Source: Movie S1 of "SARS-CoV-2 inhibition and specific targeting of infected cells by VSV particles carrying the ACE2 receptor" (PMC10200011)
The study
The authors make vesicular stomatitis virus (VSV) particles that lack the VSV-G glycoprotein gene and carry human ACE2, the SARS-CoV-2 receptor, on their surface. They test how these particles act on SARS-CoV-2 and on cells that display the viral Spike protein.

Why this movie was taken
It is a live-cell test in culture, without SARS-CoV-2 itself. The particles were added to a mixed population of HEK293T cells, some wild type and some expressing SARS-CoV-2 Spike. Single panel: grey transmitted-light image of the cells overlaid with two colours. Red reports Spike (how it was labelled is not stated in the text available). Green is GFP encoded by the VSV genome and reports infection by the particles. Images were taken every 30 min; the legend says over 10 h, but this file has 17 frames and no printed clock, so the exact time span is unsure. Scale bar 20 µm.

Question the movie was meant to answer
Which cells in the mixed population, if any, become infected, when, and how do the cells and the two signals change over time?

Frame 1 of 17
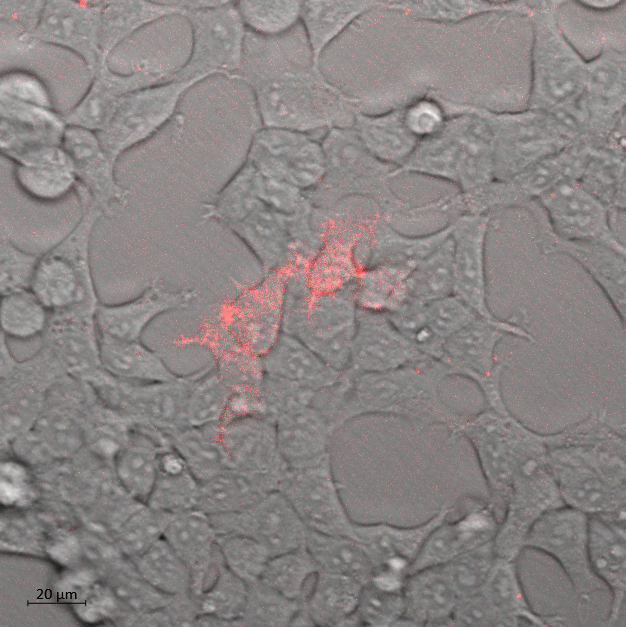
These HEK293T cells are set up to reverse SARS-CoV-2 entry: the receptor, ACE2, sits on the virus particle, and the fusion protein, Spike, on the target cell. Normally Spike on a virion binds ACE2 on a cell and, once cleaved by proteases, refolds to merge the two membranes. If Spike can do this from the cell side, the particle should deliver its VSV ribonucleoprotein into the cytoplasm, where the viral polymerase it carries would transcribe the genome and GFP would follow, typically within hours. Lacking the VSV-G gene, the genome cannot supply its own entry protein to progeny, so wild-type neighbours serve as the built-in specificity control.

At the start, Spike marks only a short chain of perhaps three or four touching cells within a largely negative layer. The signal follows their margins and thin protrusions and concentrates at one cell-cell contact, fitting Spike at the plasma membrane; a dense patch in one cell could be a secretory-pathway pool or folded membrane. No cell shows convincing GFP, so infection has not yet produced detectable reporter, though particles may already be bound. Most cells are spread, with visible nuclei and nucleoli; the few rounded ones, mainly Spike-negative, could be mitotic, loosely attached or dying.

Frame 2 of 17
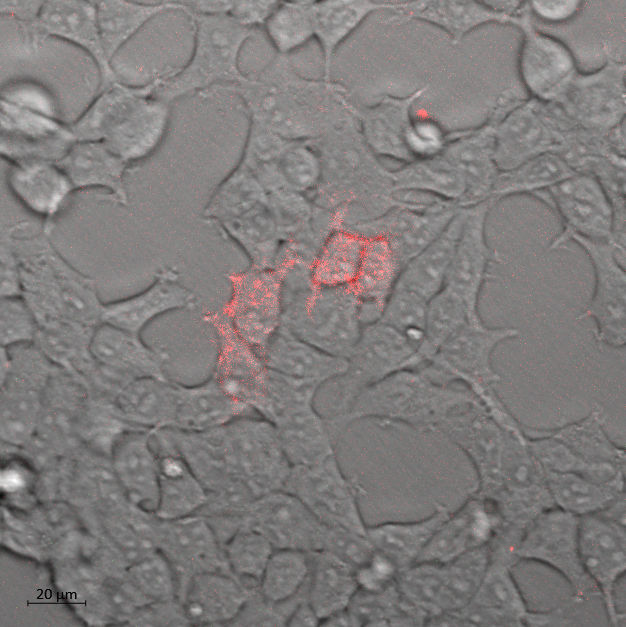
Infection has still not produced detectable GFP in any cell, Spike-positive or not. About half an hour is short for VSV to enter, transcribe and accumulate a visible, matured fluorophore, so this silence cannot separate particles that failed to enter from genomes already being expressed below detection.

The Spike cells remain individual cells. The two upper ones have pressed together, and Spike now outlines the whole border between them rather than one contact point. Two apposed Spike-bearing membranes would look doubly bright there, so local recruitment is not required. That intact border argues against fusion so far; HEK293T cells have little ACE2 of their own, but ACE2 on particles could in principle bridge neighbouring Spike cells.

The dense Spike patch in the left-hand cell has dispersed while its protrusions retracted and reshaped, which favours a transient membrane fold over a stable secretory pool, though a focus shift could contribute. Spike-negative neighbours also move and reshape, so this is probably ordinary motility.

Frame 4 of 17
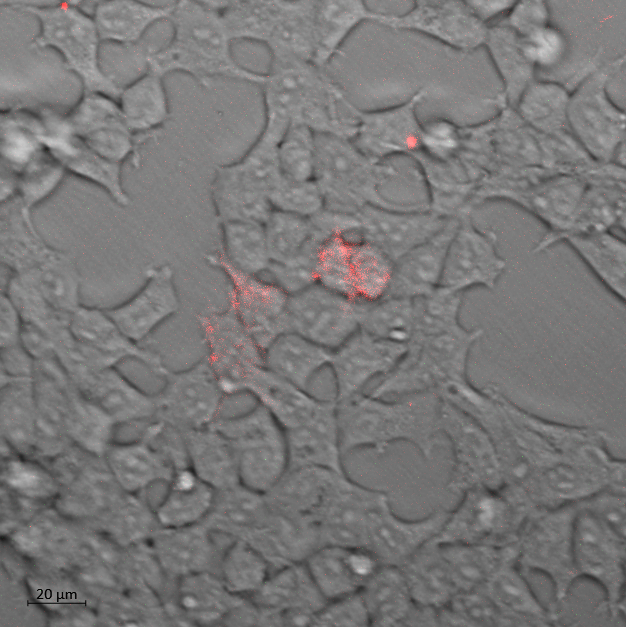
Infection remains silent: no cell shows GFP above scattered background specks at nominally 1.5 h, still early for reporter detection, so entry remains unresolved.

The Spike-positive cells are remodelling their surfaces. In the upper pair, protrusions withdraw and the cells round into a compact doublet, mainly in the later half of the interval. Actomyosin contraction or weakened adhesion could do this, and early fusion is another possibility. However, a Spike-rich band still runs between the two cell bodies. It is patchier than before, perhaps because the membrane has tilted or the focus has changed, so shared cytoplasm is not shown. In the lower-left pair, the upper cell tapers into a pointed extension along a Spike-negative neighbour. Spike signal has roughly halved in both pairs over this hour, and the weak signal over cell-free medium has dropped even more, so bleaching or fading label, perhaps with focus drift, explains the dimming better than loss of Spike protein.

Spike-negative cells also reshape: one rounded cell beside the cell-free gap has flattened by now, so rounding there was reversible and probably not death. It may be a respreading daughter, but I cannot follow a division clearly.

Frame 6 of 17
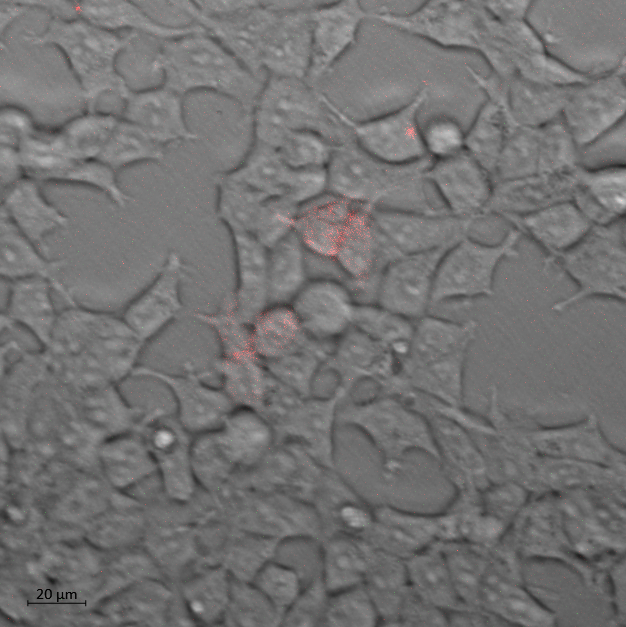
Viral expression may just be starting, and only in the upper Spike-positive pair. At nominally 2.5 h a very faint GFP signal, about two to three times background, covers the outline of those two cells, while the lower Spike cells and the Spike-negative cells stay at background. So little reporter is easily missed by eye, but its match to the pair's outline fits a viral genome that has entered and begun to be transcribed.

The upper pair is still two cells, and it is spread at this moment. The cells packed into a nearly round doublet, then respread and extended processes within the next half hour, while a Spike-rich border persisted between them. This reversible rounding makes the early fusion I raised at frame 4 less likely and fits cycles of contraction and adhesion.

In the lower group, one Spike cell has now detached its edges and rounded up. Spike-negative cells nearby have also rounded, so this change is not specific to Spike or evidence of viral damage; mitotic entry is plausible, but I see no chromosome plate. Its partner has narrowed at a Spike-rich waist, which could be a fold, a contact with an overlapping cell, or late division. Spike is dimmer overall, probably from bleaching or focus rather than lost protein.

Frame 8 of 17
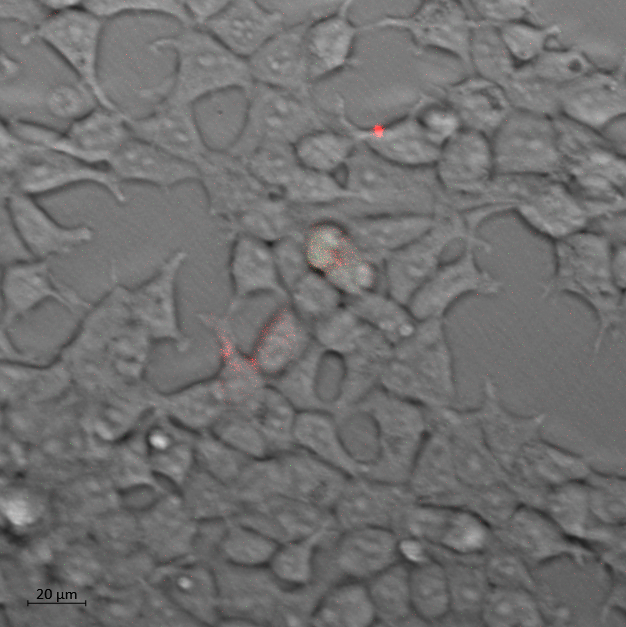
Infection is now plain in the upper Spike-bearing pair. At nominally 3.5 h GFP fills the cell bodies, clearest in the upper cell and weaker in its partner; it was already about ten times background in the upper cell half an hour earlier and has more than tripled in each cell since. At least one VSV genome has therefore probably entered and is being transcribed and translated, as expected if Spike on the cell fused with an ACE2-bearing particle. GFP in both cells could mean two separate entries or cytoplasm shared by fusion. Spike still marks part of the border, so fusion is not shown.

The pair was spread when the first trace of GFP appeared; it then retracted its processes, rounded, and has stayed compact, with a small bright bulge. VSV matrix protein is known to cause cell rounding (PMC4474437), and this order would fit it, but the pair has rounded and recovered before.

In the lower group, the Spike cell that had rounded has respread into an elongated shape without visibly dividing, and a first faint trace of GFP now follows its outline. Its partner, with a body and a process, remains GFP-negative, so Spike alone does not ensure early expression.

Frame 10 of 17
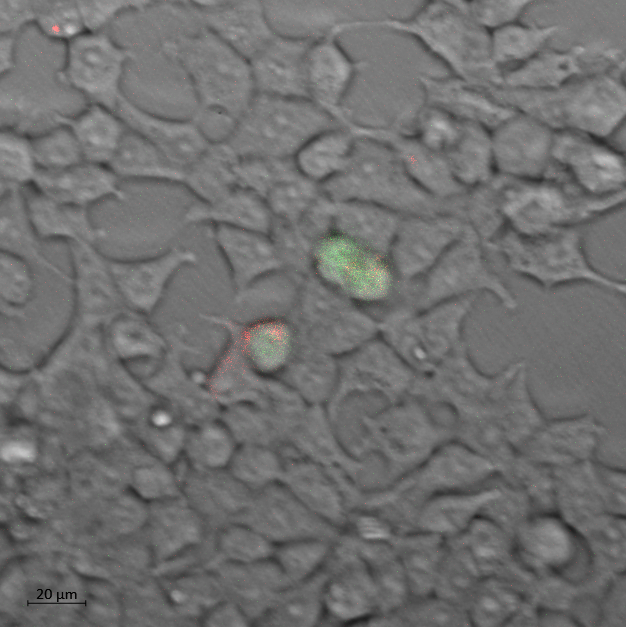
Infection is advancing in the upper pair and is now unmistakable at a second site, again in a Spike-bearing cell. By nominally 4.5 h total GFP in the upper pair has risen about sevenfold in an hour, as expected if viral transcription and translation continue. The two bodies are now almost equally bright, and the Spike border has broken into scattered patches. Shared cytoplasm or two separate infections would both look like this, and a notch remains between the lobes.

In the lower pair, the right-hand cell was still elongated when its trace of GFP first appeared; it then rounded as GFP climbed well above background, and it is brighter again now. At both sites, therefore, lasting rounding came with or just after the first faint GFP, which makes early viral effects such as those of matrix protein a better candidate, although a thicker cell also makes GFP easier to detect and both sites had rounded and recovered earlier. Its thin Spike-positive partner, still in contact, shows no clear GFP, arguing against freely shared cytoplasm there. Spike-negative neighbours, some touching infected cells, remain GFP-negative, supporting Spike-dependent entry.

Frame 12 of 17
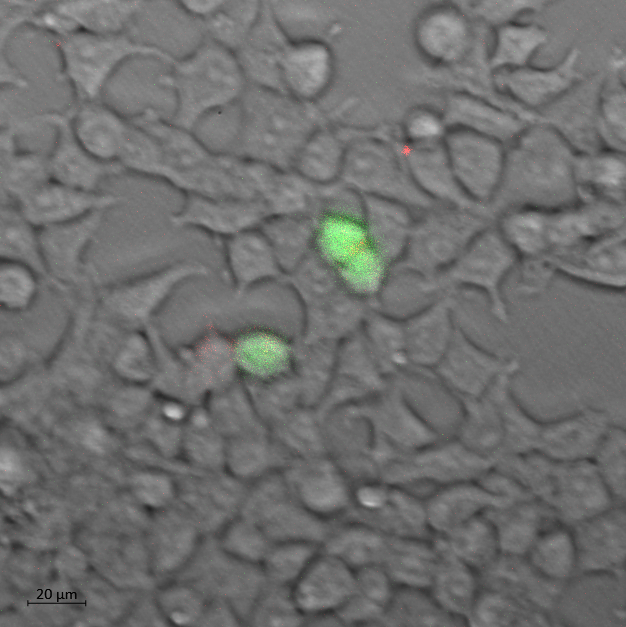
Both infected sites are accumulating more viral product, with no visible spread. Between nominally 4.5 and 5.5 h total GFP rises about threefold in the upper pair and about fourfold in the lower rounded cell, whose infection became visible later and is still dimmer. This is consistent with replicated VSV genomes providing more templates for transcription, although GFP maturation and persistence also contribute.

The upper pair looks more like two cells again. Its upper body became brighter than its partner and remains so, with a notch and some Spike signal still at the border. Freely diffusing GFP should even out within minutes across an open connection, so this argues against a wide cytoplasmic link; unequal cell thickness is a caveat.

Spike has faded on the lower infected cell. VSV matrix protein is known to suppress host gene expression (PMC3460625), but the GFP-negative partner has faded too, and Spike was fading in all these cells before GFP appeared, so bleaching or focus may suffice. That partner drew in its long process without detectable GFP, and Spike-negative neighbours also remain GFP-negative. Some of those round up, so rounding alone does not identify infection.

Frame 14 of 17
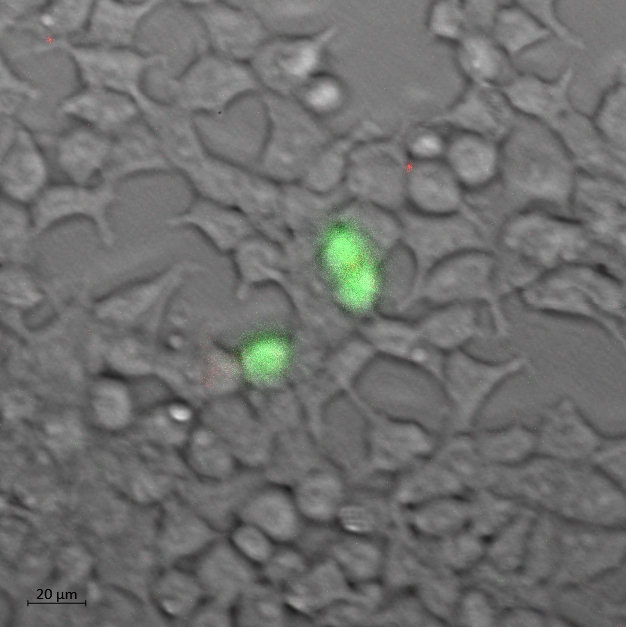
Virus-encoded GFP keeps accumulating in the three infected cells at nominally 6.5 h, and a fourth cell may now be joining them. The lower infected cell about doubles its GFP over the hour, nearly reaching the brightness of the upper pair, as expected if its later-detected infection follows a similar course of viral transcription and replication.

In the upper pair, the dimmer cell has nearly caught up. Two separate infections approaching similar levels could do this, but so could GFP exchange or a display near saturation. Two bright bodies still flank a patchy Spike border, so fusion remains unproven. All three infected cells stay compact, without respreading or visible lysis.

The lower Spike-positive partner has contracted further, and for the first time a faint GFP signal lies over it. The signal is several times stronger there than at the same distance on the other side of its bright neighbour, so simple glare does not account for it easily. A delayed infection is the likeliest reading, with GFP leaking from the neighbour or scattered light as alternatives. Spike-negative cells remain GFP-negative. One rounded cell beside the upper gap became bilobed, then two adjoining bodies, probably by dividing, while others newly rounded. Rounding in this population therefore probably includes normal mitosis.

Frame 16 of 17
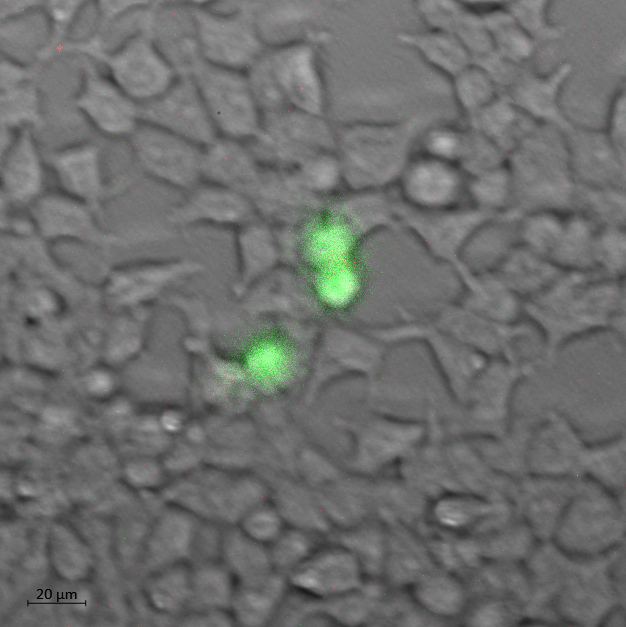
Infection is slowing in the upper pair but not at the lower site at nominally 7.5 h. Total GFP in the pair has risen only by about a sixth in the last hour, whereas the lower rounded cell, together with the light over its partner, has gained about 45%. Viral expression in the pair may be levelling off as host resources run down, but a display near saturation would hide further rise.

The two bodies of the upper pair have exchanged rank: the notch between them has deepened, the lower body has rounded up and become the brighter one, and traces of Spike remain at their border. Two separate cytoplasms would fit, but cell height and focus can shift brightness this way, so fusion is still not settled. None of the three has respread or visibly lysed.

The lower Spike-positive partner carries a stronger GFP signal than an hour ago, while its Spike signal has weakened. The signal extends over its body and stays more than twice as strong on that side of the bright neighbour as elsewhere at the same distance, so this is probably the partner's own GFP from a later infection, with some added glare.

Spike-negative cells remain GFP-negative and keep moving. Beside the upper gap, the probable daughters have flattened, supporting normal division. Near the infected pair, one rounded cell was replaced by two smaller bodies that are now flattening, while another has newly rounded into a large sphere.

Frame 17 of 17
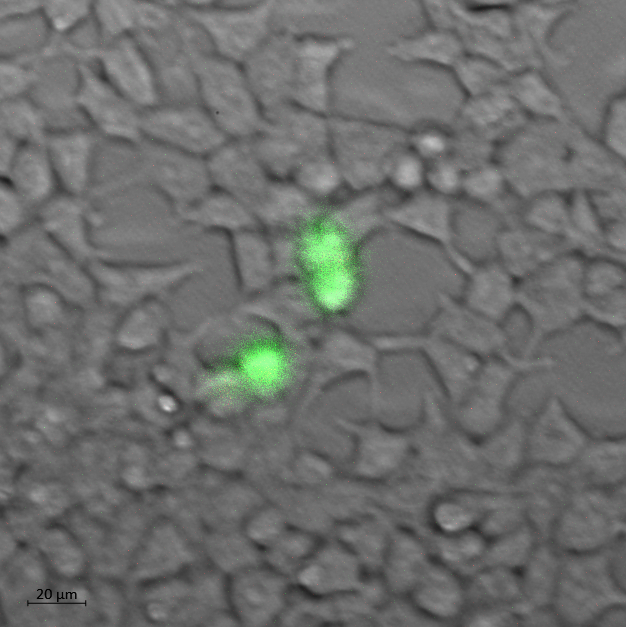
Infection ends this record, at nominally 8 h, in the same three bright cells and probably a fourth, all Spike-bearing at the start. The lower rounded cell still gains GFP across its body, so viral expression there has not clearly stopped, whereas the upper pair gains only about a tenth more, near the limit of the display.

In the upper pair the notch has partly filled in again and the two bodies are more equal in brightness. Two bright lobes remain, and fusion stays unresolved. None of the three has respread or visibly lysed.

The lower Spike-positive partner brightens sharply: GFP over it more than doubles in half an hour, while the glow on the opposite side of its neighbour does not change. Glare alone would not do this, so the partner is probably expressing viral GFP from a delayed entry. GFP passing from the neighbour through a late opening between the two remains possible.

Near the infected pair, a large, round Spike-negative cell has been replaced by two smaller round bodies side by side, most likely by division. Uninfected neighbours thus appear to keep proliferating without GFP, supporting Spike-dependent entry without visible spread into Spike-negative cells, although few Spike cells were sampled.

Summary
The system reverses SARS-CoV-2 entry: ACE2 is on the VSV particle and Spike is on the target cell. Spike-driven membrane fusion should release the viral ribonucleoprotein, whose polymerase then transcribes the genome, including GFP. Without a VSV-G gene, the virus cannot make its usual entry protein for progeny.

At the start, Spike marked a short chain of touching cells. For nominally 2 h they contracted, rounded and respread with no detectable GFP. A trace of GFP appeared in the upper pair at about 2.5 h and was plain by 3.5 h; one lower Spike-bearing cell showed a trace at 3.5 h and clear GFP by 4.5 h. GFP rose steeply to about 6.5 h, consistent with viral transcription and replication. From about 6.5 h GFP also appeared over the fourth Spike-bearing cell and grew. By 8 h the upper pair was near display saturation, while the lower site was still gaining. The three bright cells stayed compact without visible lysis. Spike-negative neighbours stayed GFP-negative, kept moving and probably divided. If the record really spans 10 h, all these times stretch by about a quarter.

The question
The movie answers this partly. Clear infection occurred in three cells that were Spike-bearing beforehand: two traceable from frame 6 and a third from frame 8. The remaining Spike-positive partner probably followed from frame 14, because its GFP rose faster than glare from its neighbour could explain. Spike-negative cells, including some touching infected ones, remained GFP-negative through frame 17, which supports Spike-dependent entry without visible spread to them. In the paper's second example GFP also appeared only in Spike-bearing cells, and one elongated Spike cell showed no visible GFP by the end, so Spike does not guarantee early expression. With few Spike cells, no particles lacking ACE2 for comparison and no visible entry step, the movies cannot establish the mechanism, infection efficiency or eventual cell death.

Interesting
First, both sites were spread or elongated when the first trace of GFP appeared, then rounded and stayed round, whereas uninfected cells that rounded often divided and flattened. VSV matrix protein, which rounds cells when expressed alone (PMC4474437), could do this. Confidence is moderate to low: both sites had also rounded and recovered earlier, and in the second example one Spike cell was already round an hour or more before its GFP. Particles with a mutant matrix protein (such as M51R), plus a chromatin marker, would test this.

Second, the upper pair became GFP-positive almost together, while in the lower pair the partner lagged its neighbour by about 3 h despite contact. The upper pair may have fused through ACE2-bearing particles, or had two separate entries; the laggard may have been entered later, or received GFP through a late opening. Confidence in the timing is good, in the cause low. Photobleaching one lobe, or mixing cells with different cytosolic dyes, would test for shared cytoplasm.

Third, most of the Spike signal faded before GFP appeared: about two-thirds in the upper pair and over four-fifths in the lower cells. The signal over cell-free medium fell as well, the image lost sharpness throughout, and a GFP-negative Spike cell in the second example also faded. Bleaching, label loss and focus drift therefore explain most of it. Viral shutoff of host expression may add to the later loss, but confidence in that is low. Identically imaged cells without particles, and endpoint Spike staining, would separate these.

